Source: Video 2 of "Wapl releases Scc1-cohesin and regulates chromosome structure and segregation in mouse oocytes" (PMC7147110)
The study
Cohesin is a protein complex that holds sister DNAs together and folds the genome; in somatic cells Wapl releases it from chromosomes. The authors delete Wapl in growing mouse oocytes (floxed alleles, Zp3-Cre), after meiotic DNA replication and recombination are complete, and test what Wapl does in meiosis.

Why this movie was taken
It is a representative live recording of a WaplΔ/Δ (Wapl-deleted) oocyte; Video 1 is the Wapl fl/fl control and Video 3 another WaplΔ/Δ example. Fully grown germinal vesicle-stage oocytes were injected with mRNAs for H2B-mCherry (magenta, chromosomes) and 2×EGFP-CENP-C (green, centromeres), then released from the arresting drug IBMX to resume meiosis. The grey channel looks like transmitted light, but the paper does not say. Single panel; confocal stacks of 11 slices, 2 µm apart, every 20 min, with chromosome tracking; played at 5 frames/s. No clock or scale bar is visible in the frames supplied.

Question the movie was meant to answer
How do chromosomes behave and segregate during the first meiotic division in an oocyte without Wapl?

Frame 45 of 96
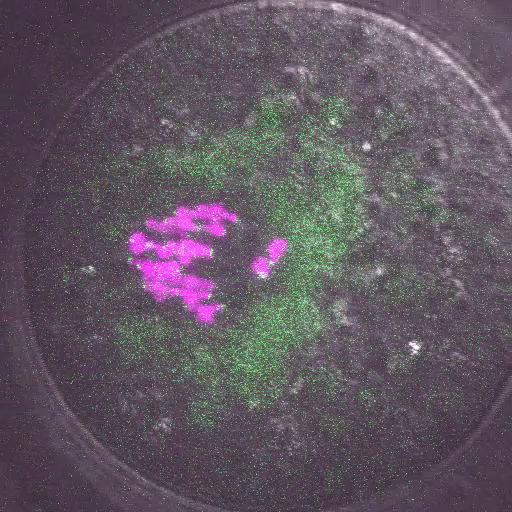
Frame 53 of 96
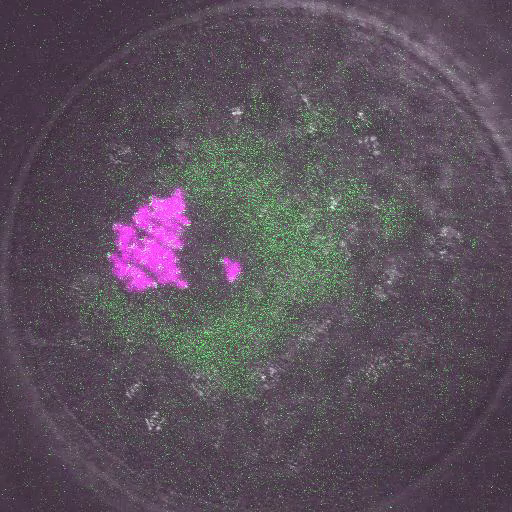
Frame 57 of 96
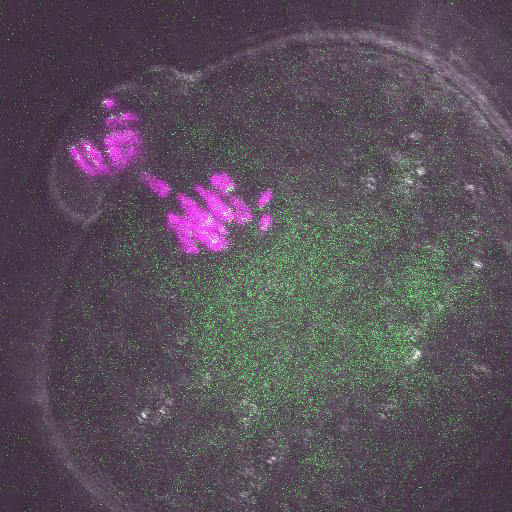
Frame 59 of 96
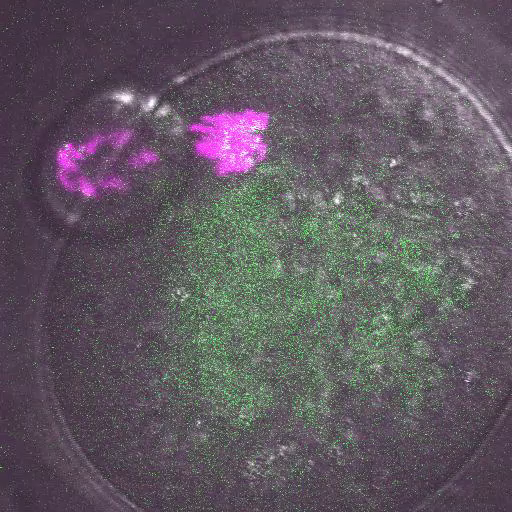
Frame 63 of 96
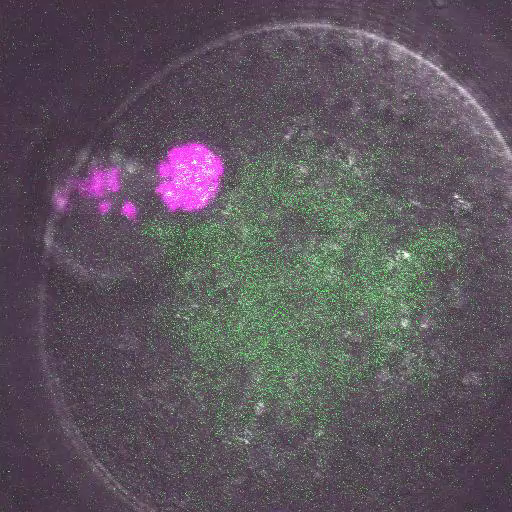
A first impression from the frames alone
Two similar small bodies lead the oocyte set after a lone chromosome sat on that side. Seen: a small triangular body stands alone on the interior side at frame 53. At frame 57 two similar small bodies lie side by side at the interior pole, beyond the main set. Inference: they could be the two chromatids of one univalent that lost sister cohesion in meiosis I, two polar univalents, or small whole chromosomes that arrived early. Early sister separation would be a different defect from homologs that fail to let go.

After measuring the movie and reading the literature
Stray chromosome body becomes two, egg side
In one mouse egg cell lacking Wapl, a chromosome body that was off the plate just before division is replaced 20 minutes later by two bodies of about half its size on the same side, which may be both partners of one chromosome pair kept in the egg, although a single chromosome splitting into its two copies cannot be excluded.

The deciding tests could not be run: sister CENP-C counts in raw stacks, identity across the 20-min gap, and a chromosome count of this egg. What follows rests on one event in one oocyte.

The observation is real. The movie shows each time twice, so frames 53, 55 and 57 are consecutive times. At the first two, one body sits alone on the interior side of the plate. At the third, in anaphase, two similar bodies lie beyond the egg-side set.

The lone body measures 314 then 277 px and 39 then 33 signal units; the two later bodies are 165 and 148 px, 20.9 and 18.0 units. Their summed signal is 0.92-1.04 of the body at 53 but 1.15-1.18 of it at 55. Dividing all signal at 57 by 20 bivalents or 40 homologs gives 39.5 and 19.8, as lower limits. In Video 3, 6 compact early-anaphase bodies have a median of 165 px and 21 units, and compact bivalents are 281-342 px. These comparisons make a small bivalent followed by two homologs the better fit. Against it, isolated bodies earlier in this movie have medians of 46-55 units, half of which exceeds the two bodies; the size check inside the egg set failed; and the two corner CENP-C peaks of frame 53 are not reproduced at 55. The display saturates and mouse chromosomes differ about threefold in size, so chromatids of a large univalent remain possible.

My leading inference (about 45%) is an unaligned bivalent at anaphase whose homologs both went to the egg side, rather than early sister separation (about 18%). Two unrelated homologs leading the set is the main rival (about 22%).

No repeat was seen in 5 other movies, including 2 Wapl-deleted ones. Video 6 has polar bodies that join the plate well before anaphase; the double-deleted Video 5 has one that joins just before; controls V1 and V4 show none in the frames viewed. Nothing here tests whether Wapl loss is the cause.

The paper prints this oocyte in Fig. 1C and marks the lone body at 08:00; the pair at 08:20 is visible but unmarked. It counts hyperploid and prematurely separated eggs without saying which this is, and its lagging definition would not score the pair. The nearest paper opened tracked both error types in aged oocytes, with sister predivision the commoner. What is left is one unmarked, undecided example of a known kind of error.

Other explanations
(1) Two unrelated whole homologs leading the egg set, the lone body having joined it: about 22%. For: homolog size; the pair exceeds the frame-55 signal. Against: isolated pair on the same side, summed signal close to the lone body. (2) Two chromatids of one large univalent (first reader's lead idea): about 18%. For: two near-equal bodies replace one; half of an isolated V2 body is 23-28 units, above the 18-21 seen, so a large chromatid is not excluded; the paper counts PSSC in 8.2% of knockout eggs. Against: bodies equal the 19.8 average and the 20.9 V3 median for homologs; no partner univalent identified. (3) Two polar univalents already separate, one overlapping or hidden at 53-55: about 9%. For: two CENP-C peaks at 53. Against: one connected body at two times. (4) Projection or depth artefact, such as one body entering the stack: about 6%.

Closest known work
Nearest: PMC4507009 (opened in passages) tracked all kinetochores in mouse oocytes and saw nondisjunction in 4/20 and predivision of sisters in 16/20 MI errors of aged oocytes; same outcome classes, Wapl present, kinetochores resolved. Its ratio favours predivision, which counts against my leading reading, although those were aged oocytes. Left as new: only an unmarked example, in one Wapl-deleted oocyte, of a marked misaligned body followed by two bodies. PMC7147110 (source; opened in passages): marks the lone body, does not connect it to the pair. PMC8054420 (opened in passages): WAPL knockdown in pig oocytes raises misalignment and lowers BUB3; no tracking of a bivalent. PMC13192740 (opened in passages): excess cohesion in juvenile mouse oocytes gives lagging and nondisjunction; different cause. PMC3898714 (abstract only): MI proceeds despite rare achiasmatic chromosomes or misaligned bivalents.

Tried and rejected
Counting sister CENP-C foci: background too frequent and signal too weak at 55 and 57. Watershed splitting of the frame-57 set into homologs failed, leaving one 2351-px object, so there is no size reference from the same set. Video 1 frame 61 as calibration: dimmer and incompletely captured (total 267 versus 435 at frame 53), not used. Tracking from frames 39-47, when two bodies were on that side: cannot be followed through 49. Late request to open the PDF figure page: refused, no calls left.

